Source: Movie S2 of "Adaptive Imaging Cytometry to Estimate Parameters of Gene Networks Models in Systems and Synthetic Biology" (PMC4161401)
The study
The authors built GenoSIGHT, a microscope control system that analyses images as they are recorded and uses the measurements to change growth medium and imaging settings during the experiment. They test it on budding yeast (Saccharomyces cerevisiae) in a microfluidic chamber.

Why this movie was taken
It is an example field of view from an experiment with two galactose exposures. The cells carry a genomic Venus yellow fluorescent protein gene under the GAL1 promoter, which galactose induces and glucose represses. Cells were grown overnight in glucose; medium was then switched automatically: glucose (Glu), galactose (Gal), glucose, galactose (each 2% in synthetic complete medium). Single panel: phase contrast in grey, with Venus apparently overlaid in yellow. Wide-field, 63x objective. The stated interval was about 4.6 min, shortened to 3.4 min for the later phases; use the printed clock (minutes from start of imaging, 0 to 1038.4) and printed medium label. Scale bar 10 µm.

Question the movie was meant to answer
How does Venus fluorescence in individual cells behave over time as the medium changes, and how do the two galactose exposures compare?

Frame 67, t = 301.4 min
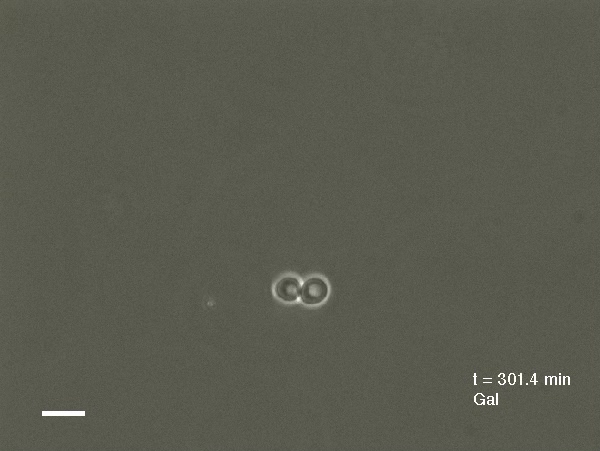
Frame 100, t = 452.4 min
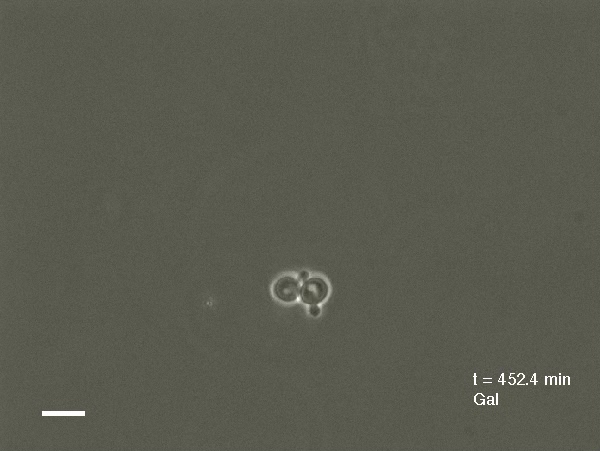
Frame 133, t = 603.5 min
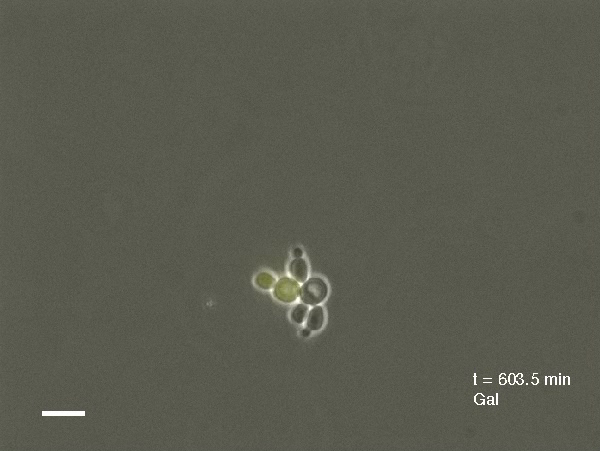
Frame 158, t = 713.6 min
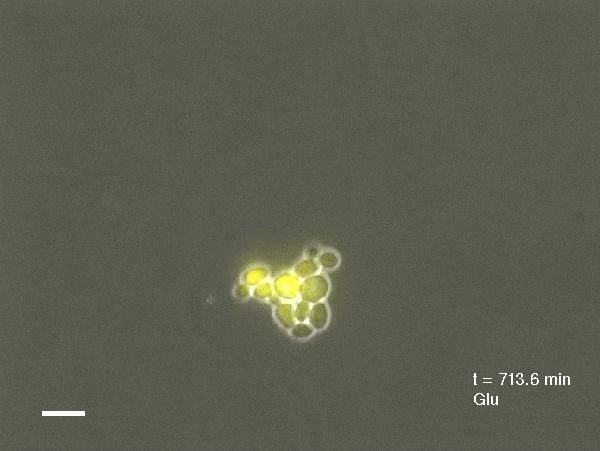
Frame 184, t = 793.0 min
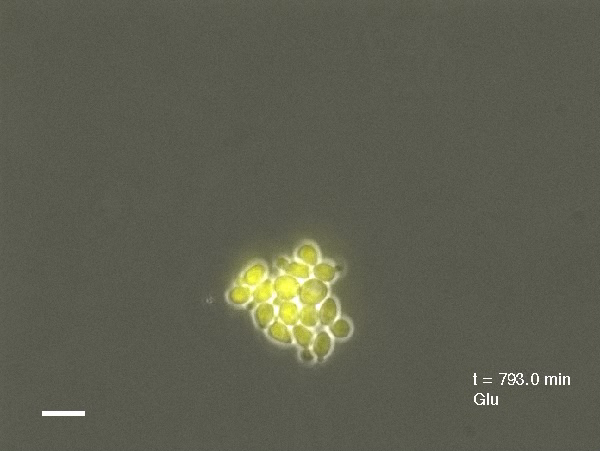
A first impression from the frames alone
Founders restart budding about two hours before any Venus is visible. Frames: after about seven hours without buds in galactose, two buds appear at about 434-448 min and enlarge, while no cell shows Venus until about 567-571 min. Established knowledge: single-cell studies of this shift report that GAL1 induction precedes regrowth. Inference: either low GAL expression below the display scale is enough for budding, or reserves, amino acids or residual sugar pay for the first cycle and GAL induction follows. Venus maturation of up to about an hour does not easily fill the whole gap.

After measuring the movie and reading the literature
Yeast resumes budding before its galactose gene glows
In one field, both of two founder yeast cells stalled for about seven hours in galactose and then began budding about two hours or more before their galactose reporter was visible; the movie cannot show whether the galactose genes were truly off or only faintly on.

What cannot be settled comes first: no raw fluorescence, gal1-deleted cells or sugar-free control is available, so the cause of the early budding is untested. The order of events is seen, in 2 of 2 founders in one field.

Yeast moved from glucose to galactose usually stops growing until it makes the enzymes for the new sugar. Here two founders sit unbudded for about seven hours. R buds at 434-439 min and L, by position, at 448 min. Second buds follow at 539-549 min (L) and 553-558 min (R), and both first daughters bud at 585-594 min. L's yellow leaves its floor at 567 min; R is clear of its floor only after about 610-640 min. Of the first six buds, five start while the mother is within one chroma step of background; the sixth is unclear because of glare. R's first daughter is still within one step at 636 min, with a growing bud that reads zero. The first reader's two-hour gap is right for L and short for R.

Maturation does not fill it: mean half-times are 10-24 min, and raffinose-grown cells in Movie S1 show Venus 25-30 min after galactose. Leftover glucose is unlikely, as growth slows at the second switch, but nothing tests exchange directly. In that second exposure Venus rises while area growth is slow, the reverse order.

My best explanation, at 45%, is weak GAL expression under the display limit that already supports growth. Growth on amino acids or reserves is 28%, and a pure rendering loss 20%. Results against or neutral: the daughter and its bud read zero; area growth does quicken just after L's onset (doubling 224, then 143, then 215 min); the slow ramp before budding holds at only one of two thresholds; a one-step block sits on R at 416 min, before its bud, and could be early Venus or codec rounding. The reader's refutation test stays open.

The source paper reports the Venus delay (t0 613 min) and memory in Fig 5 and Table 2, with no bud times. Stockwell and Rifkin report that only cells that eventually induce regrow; both founders here do induce, so the movie does not contradict that. In E. coli, lac fluorescence comes later than growth resumption. What is left as new is that visible order in yeast, for two founders. Searching was limited and one relevant paper was only partly read. I class it as a new case of a known kind: a caution that a GAL1 reporter can miss the start of growth.

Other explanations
(a) Growth on something other than galactose: SC amino acids after respiratory derepression, or reserves. About 0.28. For: the slow lag growth of E. coli matched that in media without added carbon and was put down to contaminants; respiratory genes are induced before escape from this lag in yeast; at threshold 12 area creeps up from the start. Against: no bud for 7 h; Stockwell & Rifkin state that cells do not use stored energy to propagate; a doubling time of about 220 min is fast for this (inference).
(b) Venus rose with budding and was lost in rendering, i.e. the gap is only a sensitivity effect and GAL expression was not especially low. About 0.2. For: one-step chroma dead zone; block on R at 416 min. Against: the constant yellow background shows the display is not clipped at black; the example trace in Fig 5F looks flat until about 570 min, but on a linear scale that hides tens of AU and from an unidentified cell.
(c) Maturation delay alone. About 0.03. Mean half-times are 10-24 min.
(d) Glucose left in the chamber. About 0.04. Growth stalls in the first Gal phase and slows at the second switch, which argues for working exchange; no dye check exists.

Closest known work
Nearest in yeast: PMC5293160 (opened; passages and a 12,000-character stretch). After long glucose repression cells pause about 6 h, and only cells that eventually begin GAL induction resume growth. Same shift and lag; what is left as new is the visible order, budding first, in 2 of 2 founders. Both founders here did induce later, so this does not contradict its statement that only inducers regrow.
PMC6212832 (opened, passages): Gal1-yECitrine microcolonies; induction seems to precede escape, "especially when taking into account" maturation and detection limit, which allows for visible signal after growth in some cells. 
Nearest in kind: PMC3640066 (opened, passages): E. coli glucose to lactose; fluorescence induction systematically later than growth resumption. Same order, different organism and operon.
PMC6211830 (opened, passages): MAL/GAL induction correlates with escape; its results after the start of Fig 3, the most relevant part, were not read.
PMC4511807 (opened, passages): Gal1-Venus and cell-cycle lengths at different glucose depletion rates; order of bud and Gal1 not found.
PMC3891604, PMC7599190, PMC9633002, PMC7259953 (opened, passages): lag and memory; nothing found on this order.

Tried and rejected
Sub-visible Venus rise at 416 min in R and 511-549 min in L: only one-step chroma blocks, also present in glucose frames and at 109 min, so not counted either way. Growth ramp from about 300 min as support: rejected, since threshold 12 shows slow rise from the start. "No growth change at Venus onset": rejected, doubling time goes 224, 143, 215 min. Display clipping, repeated frames and focus: background offset constant after the first frames, no duplicates, buds visible through focus shifts. First area window clipped the late colony and was replaced. Search on uninduced cells dividing in galactose could not be run, search limit reached.

